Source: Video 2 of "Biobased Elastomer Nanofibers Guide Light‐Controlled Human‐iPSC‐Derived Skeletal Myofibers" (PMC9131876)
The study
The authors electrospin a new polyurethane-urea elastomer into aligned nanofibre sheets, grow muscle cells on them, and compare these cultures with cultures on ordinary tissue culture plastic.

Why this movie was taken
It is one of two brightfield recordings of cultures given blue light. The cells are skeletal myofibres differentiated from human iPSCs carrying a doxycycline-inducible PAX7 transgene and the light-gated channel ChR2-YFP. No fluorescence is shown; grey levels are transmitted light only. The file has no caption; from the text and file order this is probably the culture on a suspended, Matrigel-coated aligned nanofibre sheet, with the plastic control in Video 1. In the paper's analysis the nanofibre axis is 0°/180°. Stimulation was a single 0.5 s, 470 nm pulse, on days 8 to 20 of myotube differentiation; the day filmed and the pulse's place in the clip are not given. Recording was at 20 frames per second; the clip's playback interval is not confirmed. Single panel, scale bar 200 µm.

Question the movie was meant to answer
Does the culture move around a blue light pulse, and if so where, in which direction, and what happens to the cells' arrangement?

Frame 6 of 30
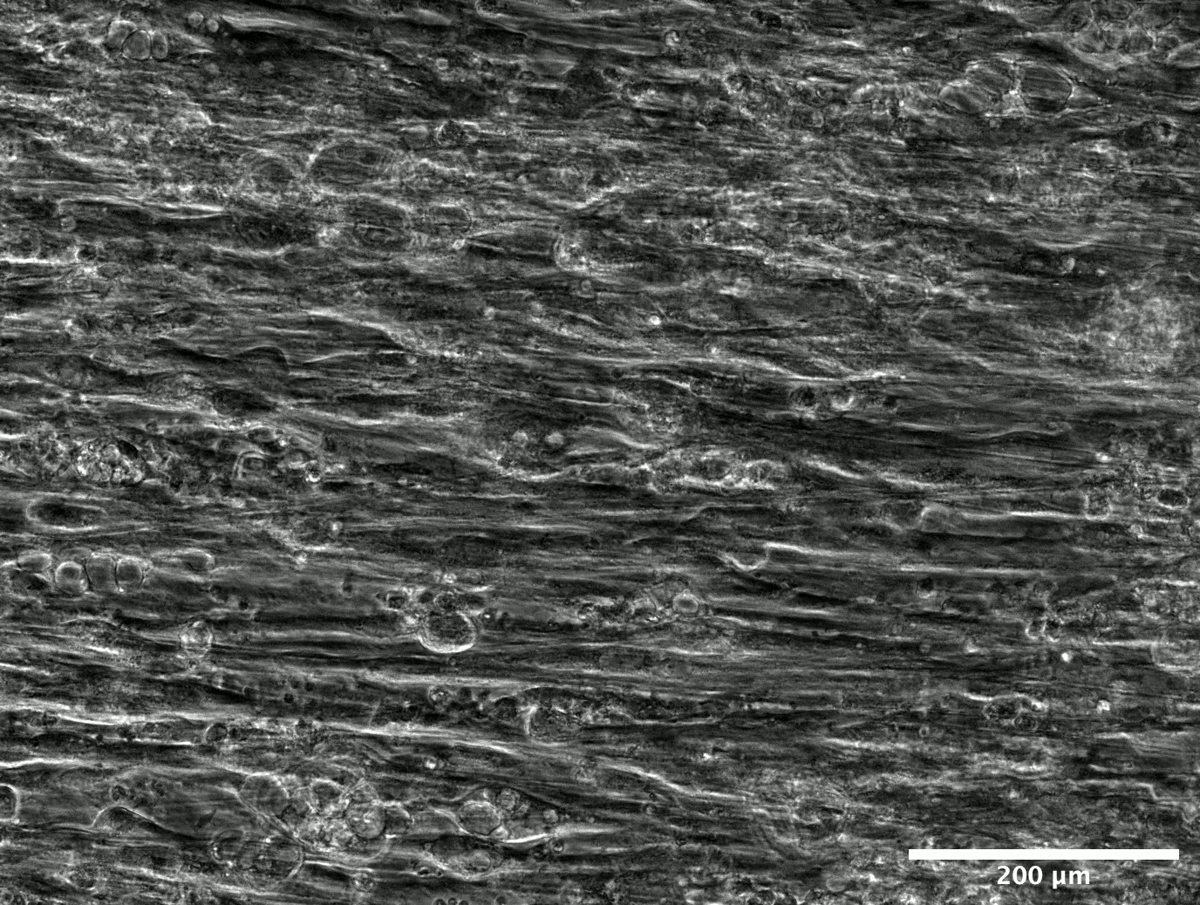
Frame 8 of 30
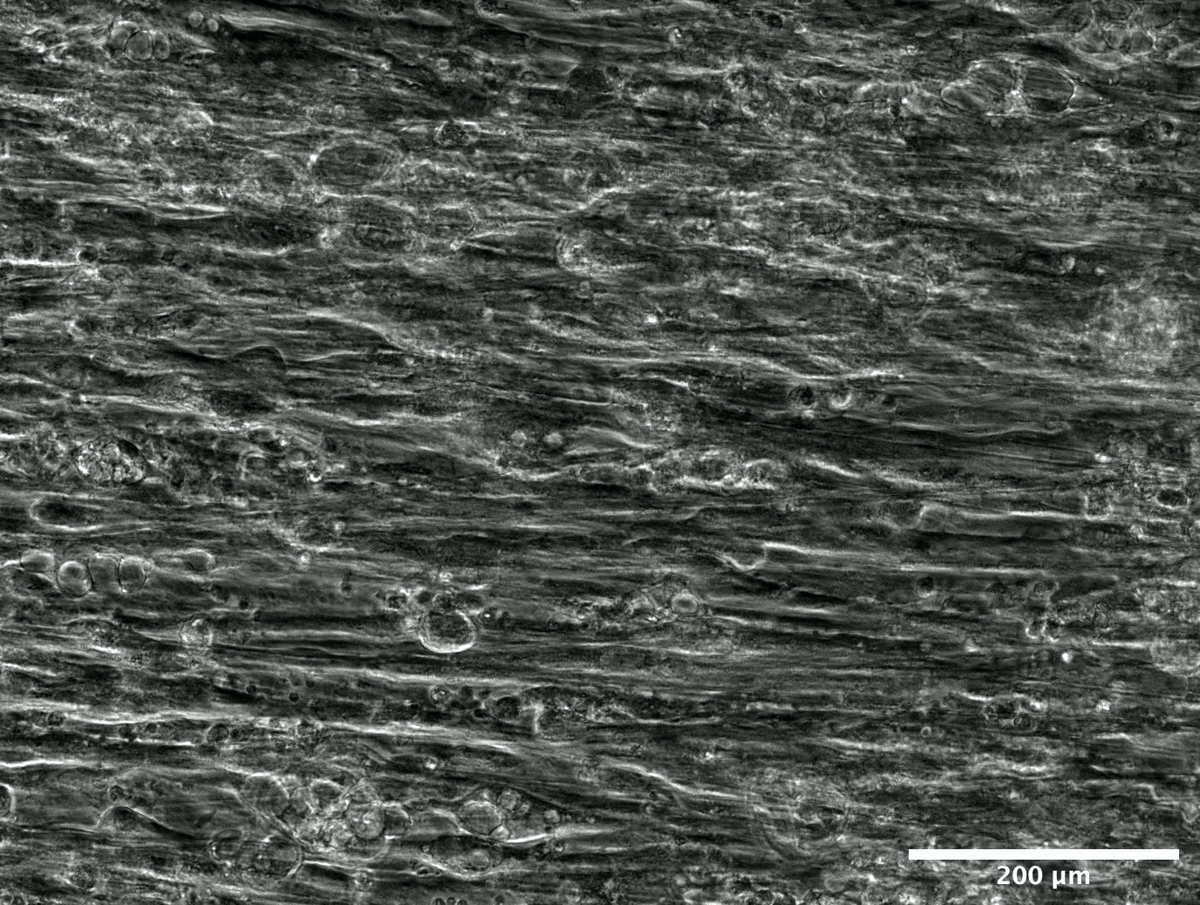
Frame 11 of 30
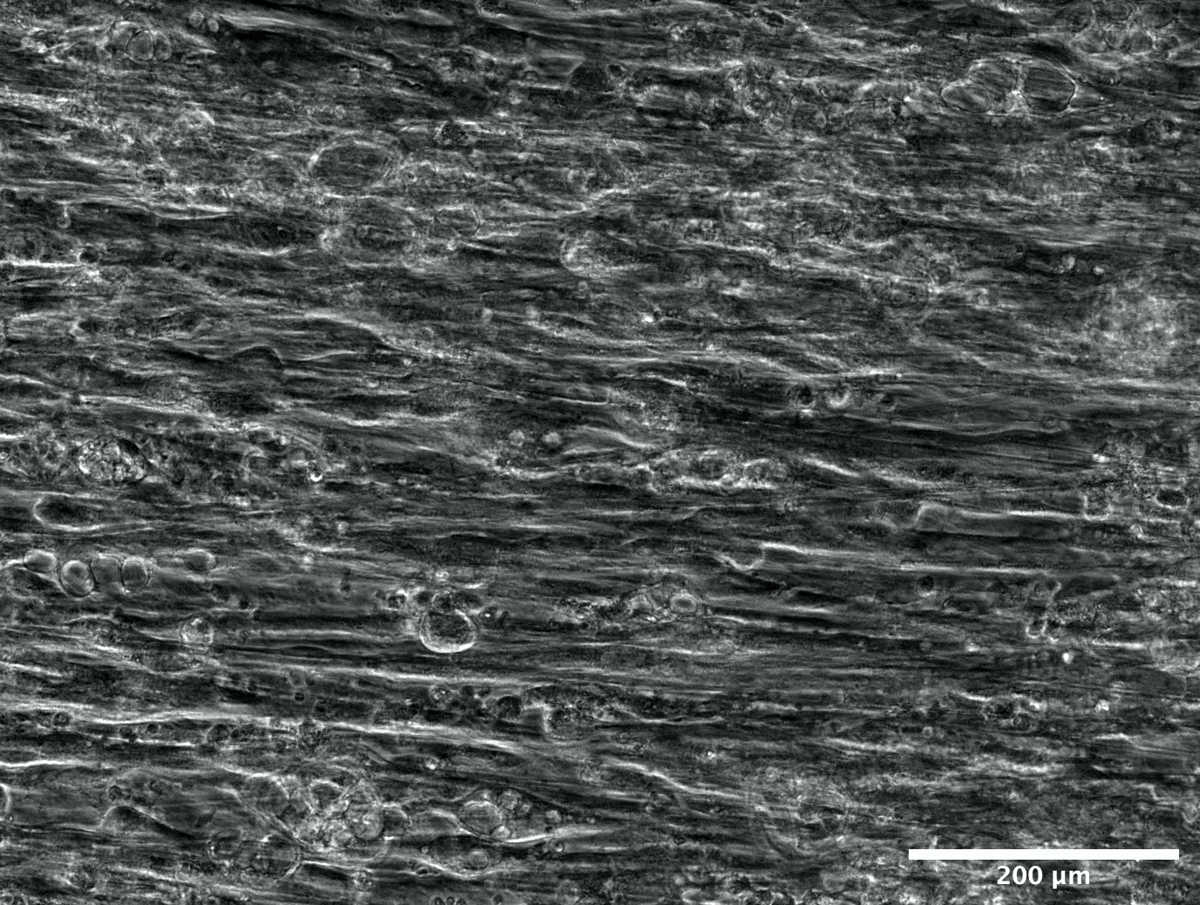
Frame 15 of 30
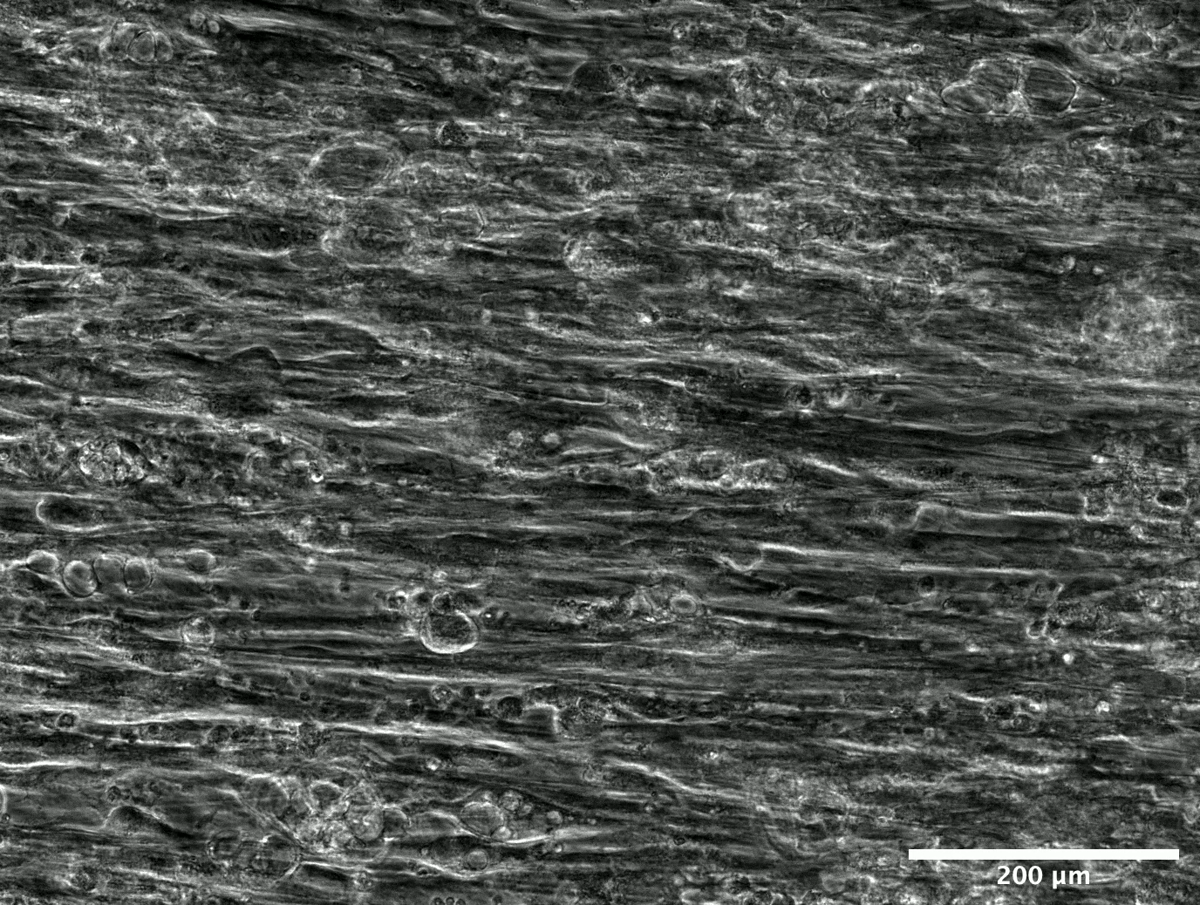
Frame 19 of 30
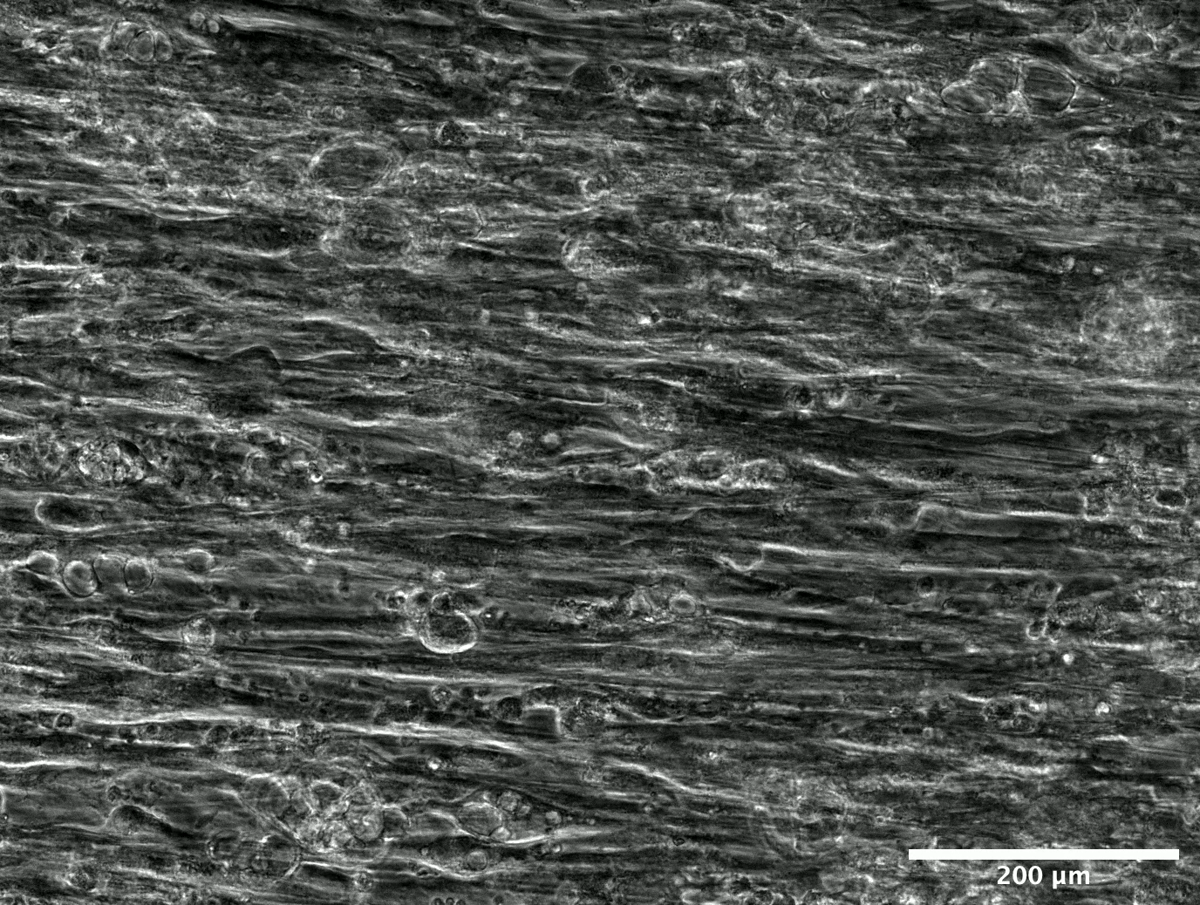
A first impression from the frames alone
One cell edge runs far ahead of its surroundings and recovers only about half. Frames: a closed round outline opens at frame 6. Its bright edge then travels about 29 µm, while mobile neighbours move up to about 8 µm. It slides back in step with the general recoil but stays about 16 µm from its start, with a space behind it. The partial return means it is still tethered. Inference: a myofibre end or loosely held cell lost part of its anchorage and is now held by a softer or longer link. If so, the nanofibre culture also fails locally under load, within an otherwise intact sheet. A different edge coming into focus could explain the first loss of outline, but not the graded travel and return.

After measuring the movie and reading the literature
One muscle-culture edge gapes open, then half closes
During one light-triggered contraction, one rounded cell edge in a sheet of lab-grown human muscle moved about 29 µm while its left neighbour moved about 4 µm, and had come back only about halfway when the clip ended; most of that incomplete return is shared with the muscle around it, so a tear is not shown.

This rests on one edge in one contraction in the only nanofibre movie, and the deciding tests (z-stack, repeat pulse, longer recording) cannot be run.

A sheet of human muscle fibres on suspended elastic nanofibres contracts when lit. In one band a rounded body stands beside small dark bodies. As contraction starts its bright left rim travels right, then returns only partly.

The movement is real. The rim is still for four frames, peaks at 29.3 µm at frame 18 and ends at 16.3 µm; six tracking templates agree. Bodies on its left move 4 µm, so a 25 µm opening forms and closes to 15 µm. Of 449 points tracked across the field, only the rim moves 25 µm or more. Drift is at most 1.2 pixels.

The proposed meaning is less secure. Incomplete return belongs to the whole field: median 40% unrecovered over those points, with 28 of 449 at or above the rim's 56%. Nearby fibre tissue is at 41%, so only about 4 of the rim's 16 µm is its own. The rim was still sliding back when the clip stopped. Nothing visibly breaks after onset: the rim-to-neighbour ratio rises smoothly, peaking in the same frame. On the right, displacement falls gradually from 29 to 8 µm; on the left there is a sharp step. A weakly held end of a shortening segment would do this.

Evidence against that reading: the ratio is not constant, climbing from 2.8 to about 5, and the other eight points moving over 15 µm all recovered better. Some yielding of a link is therefore possible, and a break within frames 5-6 is not excluded. That the body is a fibre end is inferred.

On plastic, a fibre end in the other movie tears away by about 200 µm, yet re-lengthens by about a quarter (hand-read). So partial return does not prove a surviving tether.

The authors plotted this motion without comment. Figure 6c is this field, and in Figure S8a a red spot at the rim persists from 0.25 to 0.35 s (reproduced). They say fibres relax to their prestimulation state; this clip ends before that. Figures 4, 5 and S7 do not show the event. Nearest known work is contraction-related detachment of human stem-cell-derived muscle, followed over days (PMC11047953); what is left as new is one edge's kinetics within one contraction.

Best reading: a compliant, weakly held end in an ordinary contraction (60%); fresh partial failure of anchorage 23%; a passive dragged body 14%; focus 3%.

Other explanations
1. Partial failure of anchorage, with a residual tether (first reader). For: closed outline opens within the interval 5-6; a step of about 21 µm over 10 px on the left; residual above 94% (grid) to 98% (flow) of moving tissue; rising ratio. Against: no discontinuity after frame 6, most residual shared, opening closing at the end; a pre-existing weak contact predicts the same. A break inside frame 5-6 cannot be excluded. About 23%.
2. Passive vesicle or rounded dying cell dragged and squashed between moving fibres, rim a phase halo. For: round outline, rim flattens to a straight bar, loss of fine detail. Against: motion is time-locked to the band and grades into it; but no label shows it is muscle. About 14%.
3. A different edge coming into focus. Against: tracking holds for six templates (minimum correlation 0.72-0.80), rim brightness constant, graded return. About 3%.
4. Splice or stage drift: excluded (left neighbours at 4 µm).
A partial return does not prove a surviving tether: a plainly torn fibre end in Video 1 also re-lengthens (1 fibre, hand-read).

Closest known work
Nearest outside the source: PMC11047953 (opened): contraction of human iPSC-derived skeletal muscle risks detachment, and metalloproteinase inhibition prolongs attachment. Same kind of weakness; differs in being followed at culture level over days, with no single-edge kinetics. Left as new: a quantified opening and partial return of 1 edge within 1 contraction.
PMC9131876 (source, opened): same field's hot spot plotted; detachment reported for plastic only.
PMC10427763 (opened): optogenetic myotubes with PIV; states contraction is heterogeneous along the cell and so tracks nuclei. Same idea of uneven displacement; no opening edge.
PMC6858319 (opened): detached lama2-deficient zebrafish fibres survive hyper-contracted and many reattach; in vivo, genetic, over days.
PMC4096842 (abstract only): Tsp4b-depleted zebrafish muscle detaches on contraction.

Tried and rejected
- Drift, brightness change, splice: rejected.
- Integer-pixel tracking made several left and upper neighbours seem to return to zero; sub-pixel tracking of the two left bodies gives 29-37% residual, so it was dropped.
- Break sought as a jump in the rim-to-neighbour ratio: none after frame 6.
- Constant ratio (purely elastic amplification): rejected, it rises from 2.8 to about 5.
- My first rank for the residual (98th percentile, flow) softened to about the 94th with the rim's own tracker on a grid (28 of 449).
- Template dependence: six variants agree.
- Comparable openings elsewhere: none clean.
- First flow run timed out after frame 17; finished in a second run.
- Eight literature searches gave no single-edge partial recoil.

